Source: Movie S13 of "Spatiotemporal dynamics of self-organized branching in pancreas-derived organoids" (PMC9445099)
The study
The authors embed single primary mouse pancreatic ductal adenocarcinoma (PDAC) cells in floating collagen I gels, film the organoids that grow from them over about two weeks, and use inhibitors to test which cell processes matter for their shape. The tumour cells come from genetically engineered mice, probably Ptf1a-Cre; Kras-G12D (the genotype is not stated for this movie).

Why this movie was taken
It is a drug experiment. Aphidicolin, which blocks cell proliferation, was added at 2 µg/mL to a branched organoid at day 7, and the organoid was imaged live from day 7 to day 9. Left panel: nuclei labelled with the DNA dye SiRDNA (white). Right panel: bright field of the same field. Both are maximum projections of confocal stacks. One image every 20 min; the printed clock (hh:mm:ss) runs from 00:00:00 to 38:20:00. Scale bar 100 µm. There is no untreated organoid in this movie.

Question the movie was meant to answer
What happens to the organoid, its branches and its cells over time when proliferation is inhibited?

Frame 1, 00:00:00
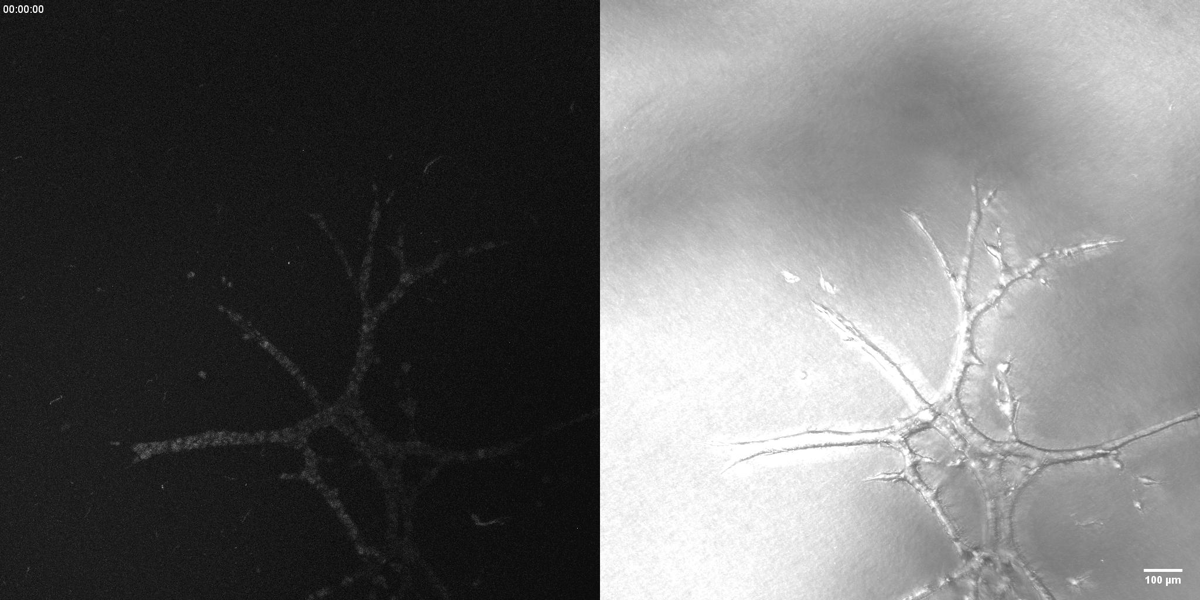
The organoid is probably the clonal progeny of one PDAC cell, which a week of division and invasion has turned into a branched epithelial tree in collagen I. Its branches are multicellular cords: SiRDNA-stained nuclei pack several abreast in the thick branch reaching out from the hub, and thin to about one or two abreast toward the narrow tips. In branching organoids of this kind, tip cells pull on and remodel collagen as they advance, cells migrate along the branch behind them, and division supplies new cells to lengthen and thicken it. A lumen usually forms later; none can be made out here.

Aphidicolin inhibits replicative DNA polymerases, so cells stall at the G1/S boundary or in S phase, while those already in G2 can still divide once. It does not directly target actomyosin or adhesion. The experiment therefore asks how much the branches depend on new cells, and how much on migration and traction by existing ones.

At the start the tree looks intact and invasive, with tapered, spiky tips, short side branches, and a few cells or small clusters lying in the gel beyond the tips, which probably detached from them. Nuclear signal is faint, perhaps because the dye is still loading, so later brightening alone would not mean more DNA or more cells.

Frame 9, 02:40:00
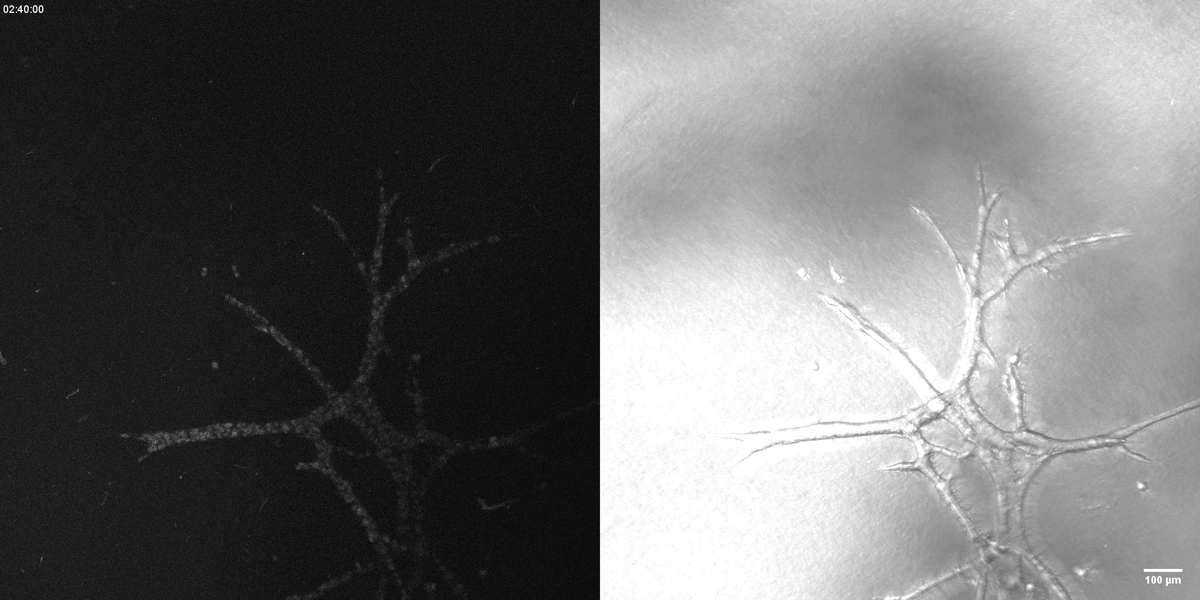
The organoid keeps its invasive form, and its cells stay motile during these first hours in aphidicolin. No branch visibly retracts, thins or breaks, as expected while the branches can still be shaped by cells already present. The topmost tip already gains roughly 30 µm on the surrounding gel.

The short side branch beside the hub changes most: its ragged, loosely joined cells draw into a straighter, more continuous column, probably by cell-cell adhesion and contraction. From the facing flank of the trunk a pointed protrusion, with SiRDNA signal at its base, lengthens toward that column, so two parts of the tree are growing toward each other. On the trunk's opposite flank a thin spike, present from the start, probes the collagen. The thick branch keeps its forked front, where a leading nucleus reaches ahead of the packed ones.

The tree also moves with its gel. Material in the matrix shifts inward from the thick-branch side and up from below, but hardly moves beyond the upper tips. Such uneven displacement suggests that traction is compacting the floating collagen, with sample drift added, so tip positions alone do not measure growth.

SiRDNA brightens along all branches together, which fits continued dye loading. Divisions cannot be resolved, so proliferation arrest is not shown yet.

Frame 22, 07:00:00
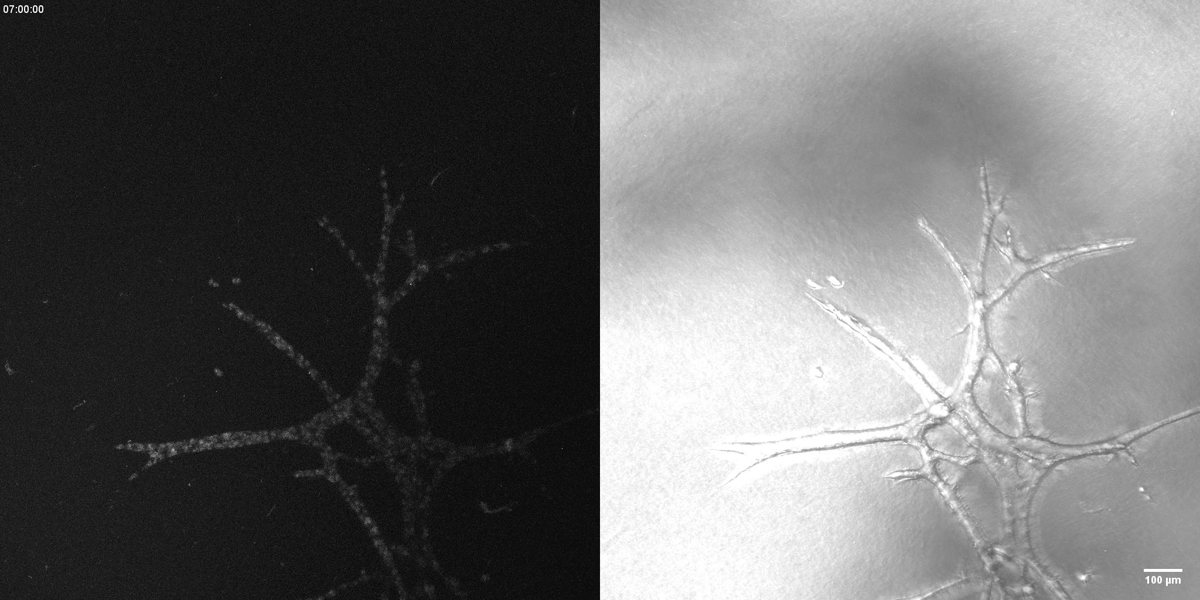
Existing cells are still invading collagen seven hours into aphidicolin, so protrusion and migration do not stop when the drug is added. The topmost tip gains another 35 µm or so on the gel. At the front of the thick branch the fork opens into two prongs, and nuclei now lie in single file in the leading prong and isolated in the other. Cells are probably moving forward out of the packed stalk.

The trunk sends cells out on both flanks. On one side its pointed protrusion meets the short side branch between about 04:40 and 07:00, and the two now look continuous, which would close a loop, although a projection cannot prove fusion. On the other side the thin spike thickens from about 05:40, and a dim nucleus appears inside it, some 25 µm from the trunk, so a single cell is probably starting to leave.

The tip of the neighbouring diagonal branch extends toward the detached cells, although its front nuclei mostly drift with the gel. This looks like cytoplasmic reach more than cell advance. The two detached bodies, each with two nuclear spots and so perhaps each a pair of cells, change shape and approach each other, so they are alive and motile.

The short side branch is knobbly again. No branch has regressed, and arrest remains unproven because divisions cannot be resolved.

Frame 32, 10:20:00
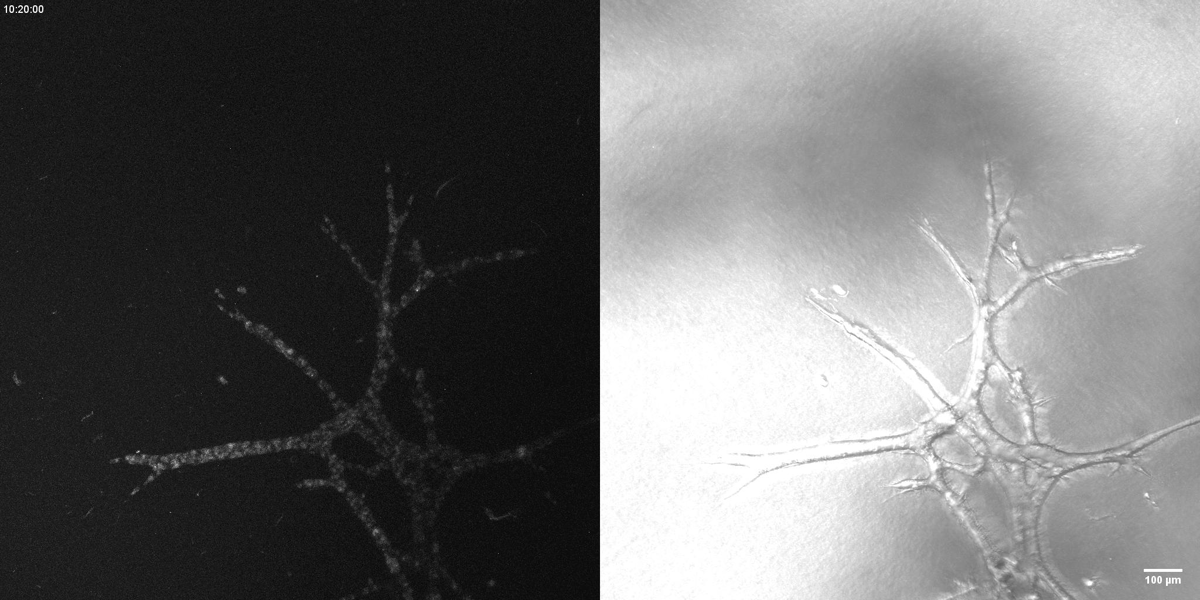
Ten hours into aphidicolin, existing cells are carrying the invasion forward. Against nearby matrix debris, which drifts with the gel, the leading prong of the thick branch and the topmost tip each advance roughly 30 µm, and nuclei near the front of the right-hand upper branch gain about 20–25 µm. Migration from the packed stalk probably supplies the thick branch's prong, because its leading nuclei are sparse or in single file; late divisions by cells past S phase cannot be excluded.

At the diagonal branch, nuclei now follow the earlier cytoplasmic reach, so the tip has become real cell advance. They approach the nearer detached body until it looks almost like the head of the branch, though a projection cannot show whether they have joined.

The spike on the trunk's flank lengthens from about 80 to 130 µm, and the dim, elongated nucleus inside it moves on to some 60 µm from the trunk. A single cell is therefore migrating out through the collagen, still joined to the trunk by a thin process. On the opposite flank nuclei now lie along the bridge between trunk and short side branch, so that link has become a cellular cord. Fine spikes also become more evident along branches near the hub. No branch breaks or retracts, so halted DNA replication has not yet visibly limited outgrowth.

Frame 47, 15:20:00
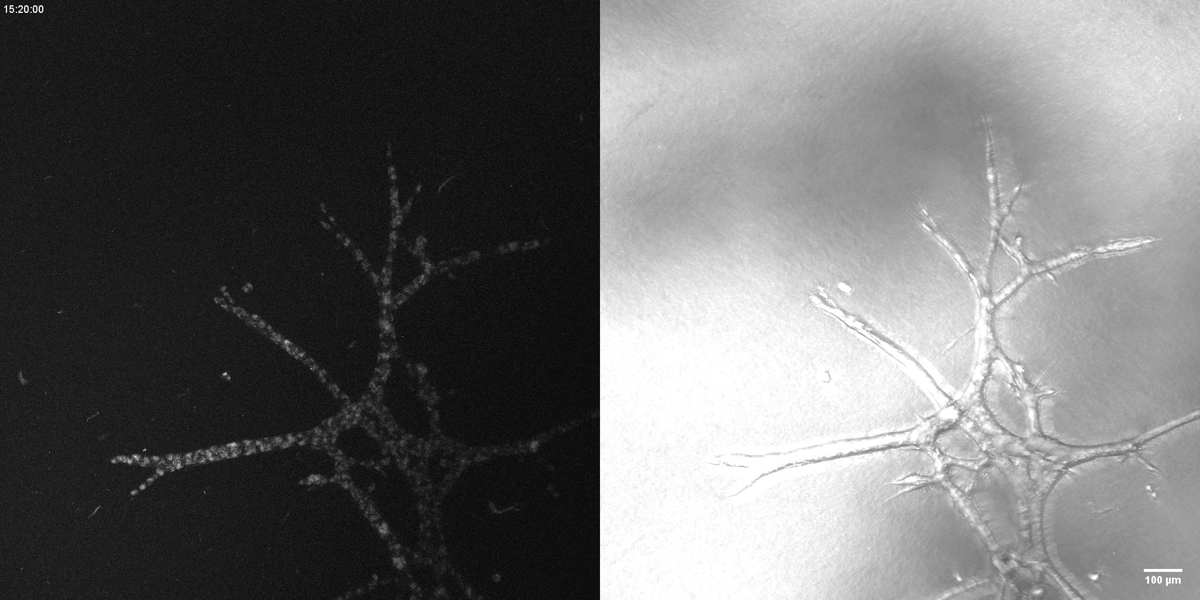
The upper branches are still invading at 15 hours, now with few nuclei behind each tip. The topmost tip advances steadily, its front nucleus gaining roughly 40–50 µm on nearby debris, with faint cytoplasm reaching further ahead. The right-hand branch extends by perhaps 30 µm. Its nuclei sit as separate, spaced units, as expected if a nearly fixed cell pool is spread over more length, though dye loading also makes nuclei easier to resolve.

The thick branch slows at its leading prong, which gains only about 15 µm, while nuclei line up in single file in the other. Cells are probably still migrating into it from the stalk. The nearer detached body now looks continuous with the diagonal branch's head. Its former neighbour rounds up and stays apart. The isolated body between the diagonal and thick branches, elongated and two-lobed earlier, now shows two distinct bright DNA spots about a nuclear diameter apart: two neighbouring nuclei, or one breaking up.

The single cell leaving the trunk has moved about 75 µm out, and its leading process reaches the base of the diagonal branch while a thin tether still runs back to the trunk. Traffic between branches therefore continues without tip growth. Fine spikes continue near the hub. No branch retracts, so slowing is local, and without an untreated organoid it cannot be assigned to the drug.

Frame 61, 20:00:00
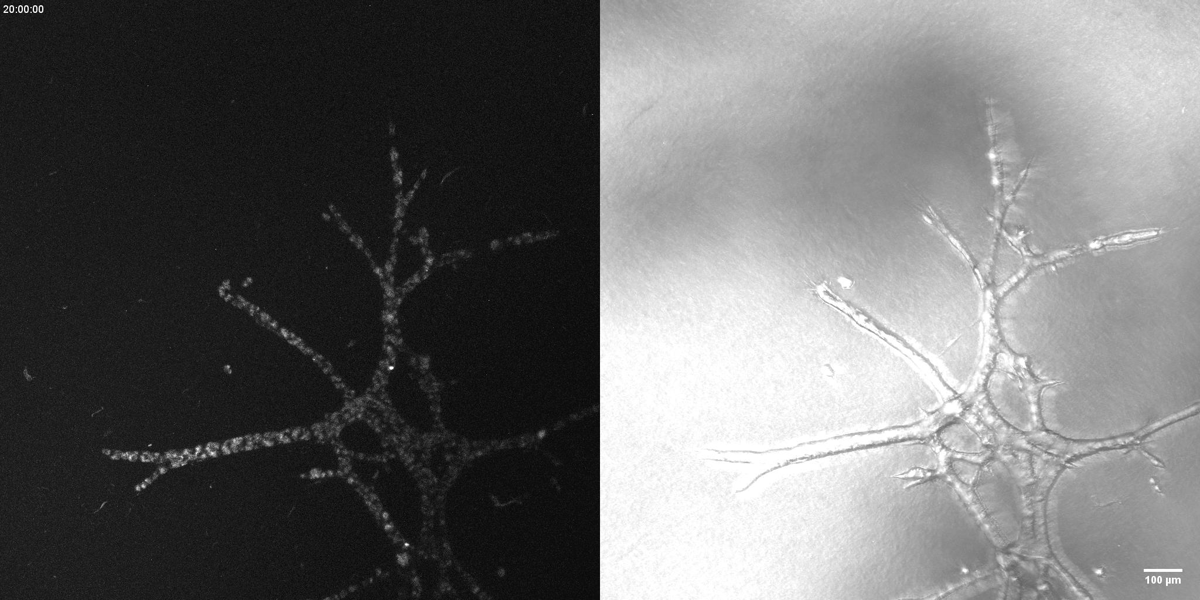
The organoid is still invading at 20 hours, but its tips now behave differently from one another, so outgrowth is local and intermittent rather than uniformly arrested. Relative to the drifting debris, the topmost tip and the thick branch's leading prong each gain roughly 30–40 µm; the prong's earlier slowing was only a pause. Its sister prong and the diagonal branch merely drift with the gel. In the right-hand branch, nuclei move forward into the end faster than its outline extends and leave a widening stretch behind them with few nuclei. The short branch left of the topmost one loses about 25 µm at its front nuclei after 16:00, while the short branch on the other side gains about 20 µm.

The cell migrating out of the trunk loses its tether at about 19:00: its rear process parts from the trunk, and the cell now lies alone between the two branches.

A compact, intensely SiRDNA-bright spot appears at the trunk's edge near the hub by 16:00 and persists for four hours, too long for an ordinary mitosis. It is probably a pyknotic nucleus; another spot appears late in the lower branch. The isolated body's two DNA lobes stay side by side without moving apart, so they give no evidence of division. Replication stress could cause such deaths, but so could normal turnover.

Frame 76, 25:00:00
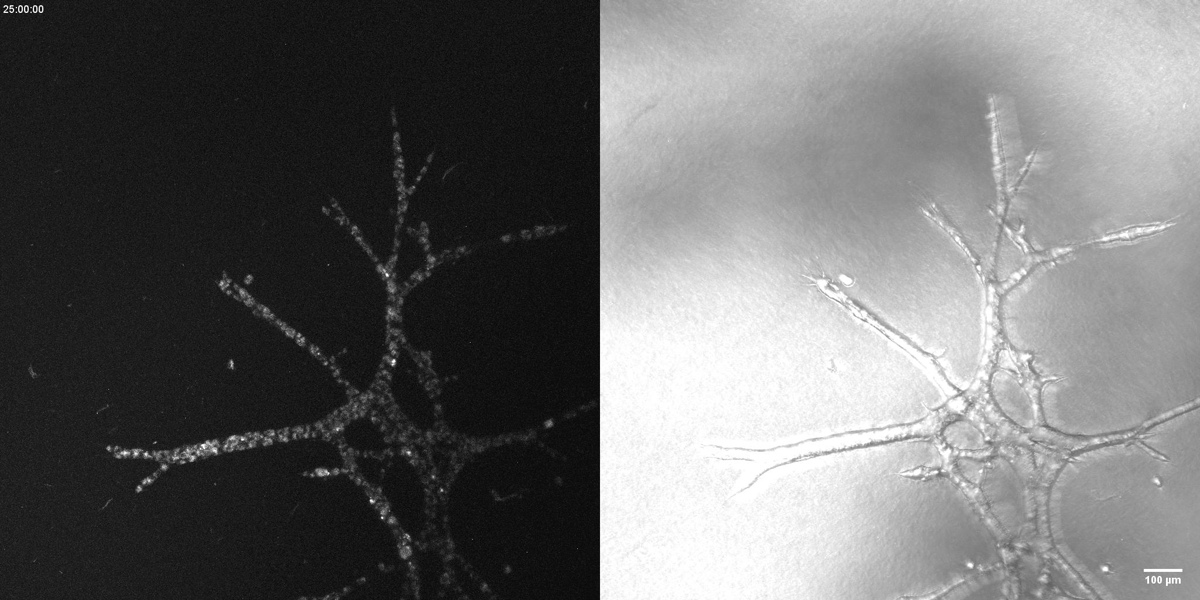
The organoid keeps reaching into collagen at 25 hours, but nuclei follow at only some tips. Relative to drifting debris, nuclei at the topmost tip gain roughly 20–25 µm, and those in the short branch to its right gain about 30 µm and spread into a thin line; the short branch on the left only holds its position. The right-hand branch turns a blunt end into a long taper, and the diagonal branch sprouts spikes from its head; in the diagonal branch, cytoplasm extends farther than the front nuclei. Behind the leading cells of the right-hand branch, a cord about 75 µm long is now nearly empty of nuclei, as if front and rear cells were moving apart. The thick branch's leading prong advances until about 23:20, then slips back, although packed nuclei remain behind it, so cell supply alone probably does not set its pace.

The cell that left the trunk reaches the base of the diagonal branch by about 24:00, where a nucleus bulges out beside it. It appears to have crossed from one branch to the other, though a projection cannot prove contact.

More compact, SiRDNA-bright spots appear: one at the upper trunk fork from about 23:20 that persists, others in the hub and lower branch. This suggests increasing pyknosis, perhaps from replication stress, though dye loading also raises contrast and no control excludes normal turnover.

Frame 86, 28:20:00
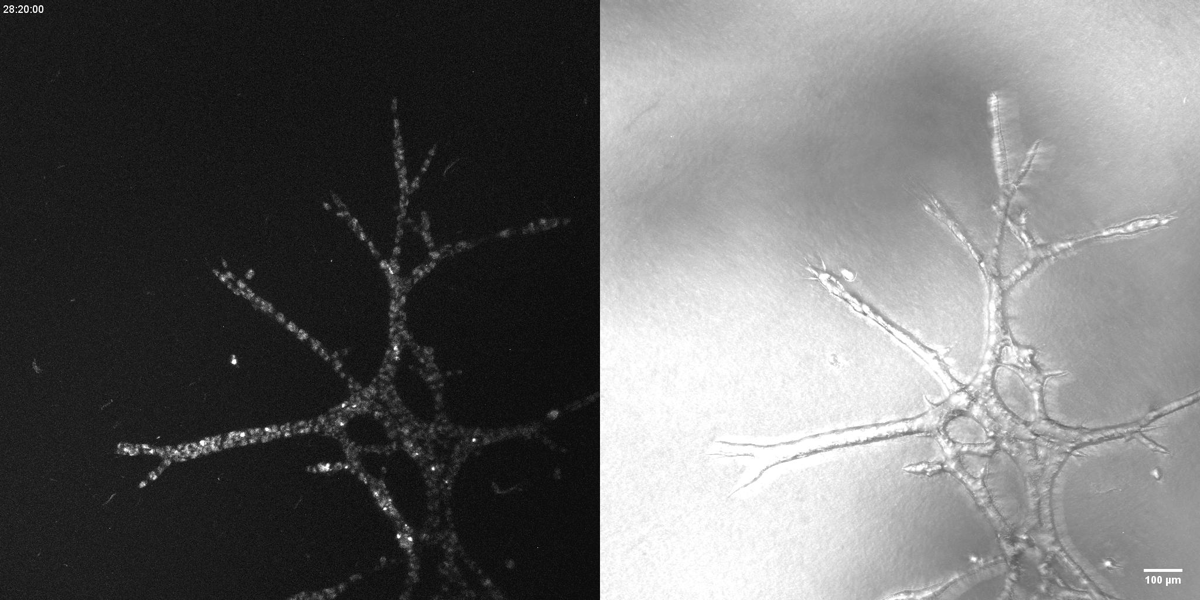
Cell death probably spreads through the organoid while its surviving cells keep invading. Compact SiRDNA-bright spots gather around the hub's loop from 25:40 and multiply, then stud the thick stalk, the short side branch and the lower branch by about 27:20; spots standing well above their local surroundings about double in number over this interval. Several persist for hours, favouring pyknosis over mitosis. In the isolated body, one of the two DNA lobes condenses into an intense spot at about 27:00 while the other stays dimmer, consistent with collapse of one nucleus. Prolonged replication stress is a plausible cause, although dye loading exaggerates the contrast and no control excludes normal turnover.

At the diagonal branch, front nuclei now follow the earlier spikes, gaining roughly 25 µm on the gel, and the head splits into small prongs. The topmost tip gains about 20 µm and the short branch to its right about 10 µm. In the thick branch's leading prong, nuclei draw back slightly beyond gel drift while the faint outline holds, so its cells are probably regrouping rather than the branch collapsing. Every branch remains continuous: scattered deaths have not yet undone cohesion.

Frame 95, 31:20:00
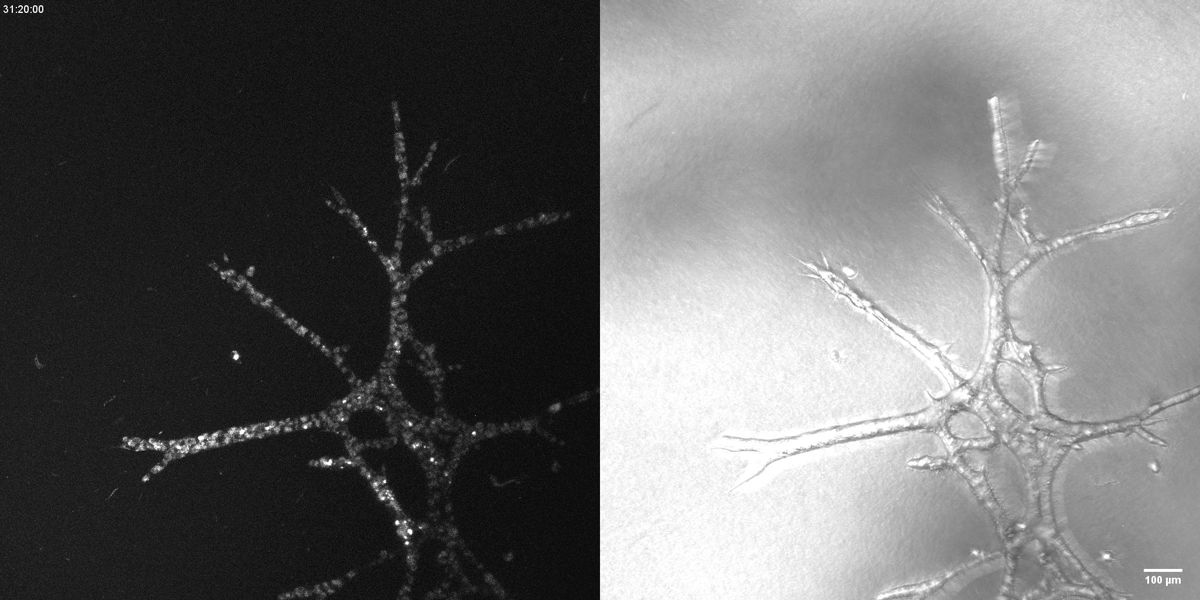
The organoid's outgrowth slows over these three hours, with only the diagonal branch clearly still invading. Its front nuclei gain roughly 10–15 µm on drifting debris and its spikes reach further into the collagen, away from the rounded neighbour. The topmost tip, until now the steadiest invader, stops advancing soon after 28:20 and slips back about 20 µm relative to the gel, and the thick branch's leading prong draws back by about 10 µm. The sister prong mostly moves with the matrix, and the right-hand branch gains only a few micrometres. Earlier stalls reversed, so this could be another pause. It could also mean that fewer healthy cells remain to advance the tips, but the thick stalk is still packed.

Compact SiRDNA-bright spots persist in the lower branch and around the hub's loop; bright nuclei also appear in the short branch left of the topmost one. The isolated body's condensed lobe stays dense beside its dimmer partner, strengthening the case that this nucleus is dead. Once formed, condensed nuclei rarely disappear, yet the branches remain continuous, so neighbours' adhesion and the surrounding collagen probably preserve the tree's shape.

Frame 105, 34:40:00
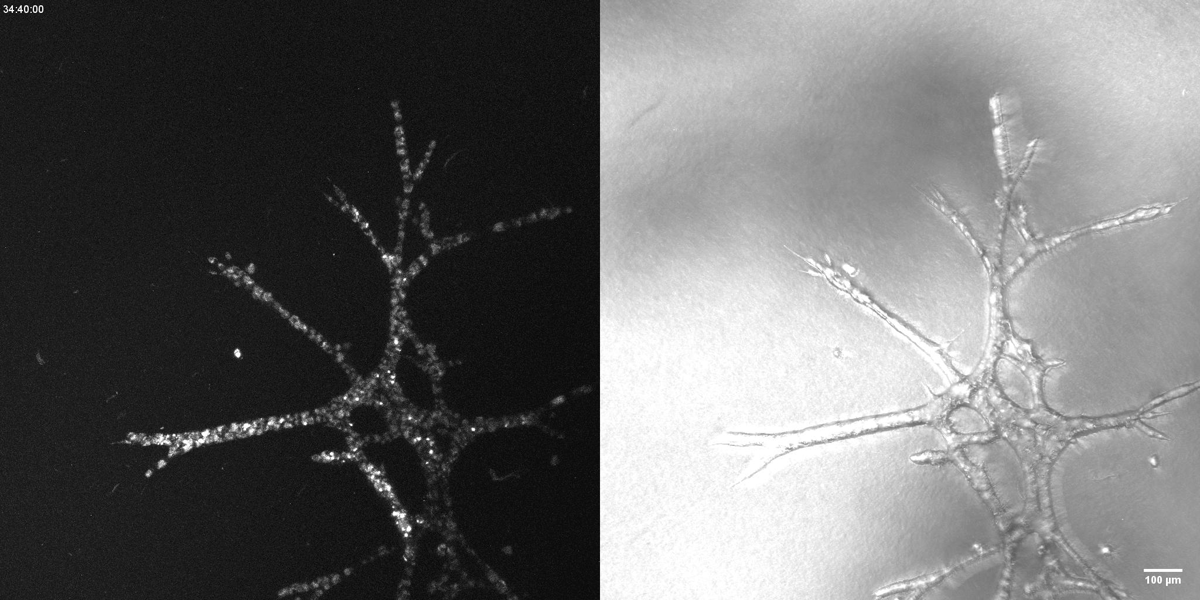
Outgrowth stays confined almost entirely to the diagonal branch. Its cells push spiky protrusions roughly 20–30 µm further into the collagen, while its front nuclei gain only about 10 µm on the drifting debris and fan out into separate small prongs. Protrusion again leads and cell bodies follow.

The topmost tip slips back a little further, by about 10 µm, so it has now gained nothing for some six hours and this looks less like a brief pause. The right-hand branch and both prongs of the thick branch mostly move with the gel. In the right-hand branch the rearmost nucleus of the front group has shifted back toward the hub since about 25:00, narrowing the nucleus-poor stretch behind it to some 50 µm, so cells there can still reverse along the cord. In the sister prong, gaps persist between the few nuclei, as if a fixed set of cells were spaced out. The stalk behind remains packed, so local motility or cell health probably limits advance more than cell number.

Compact SiRDNA-bright spots persist around the hub and lower branch and become more evident at the upper fork, consistent with continuing pyknosis. In the isolated body the second DNA lobe now brightens and abuts the first, so both look condensed. No branch breaks or collapses.

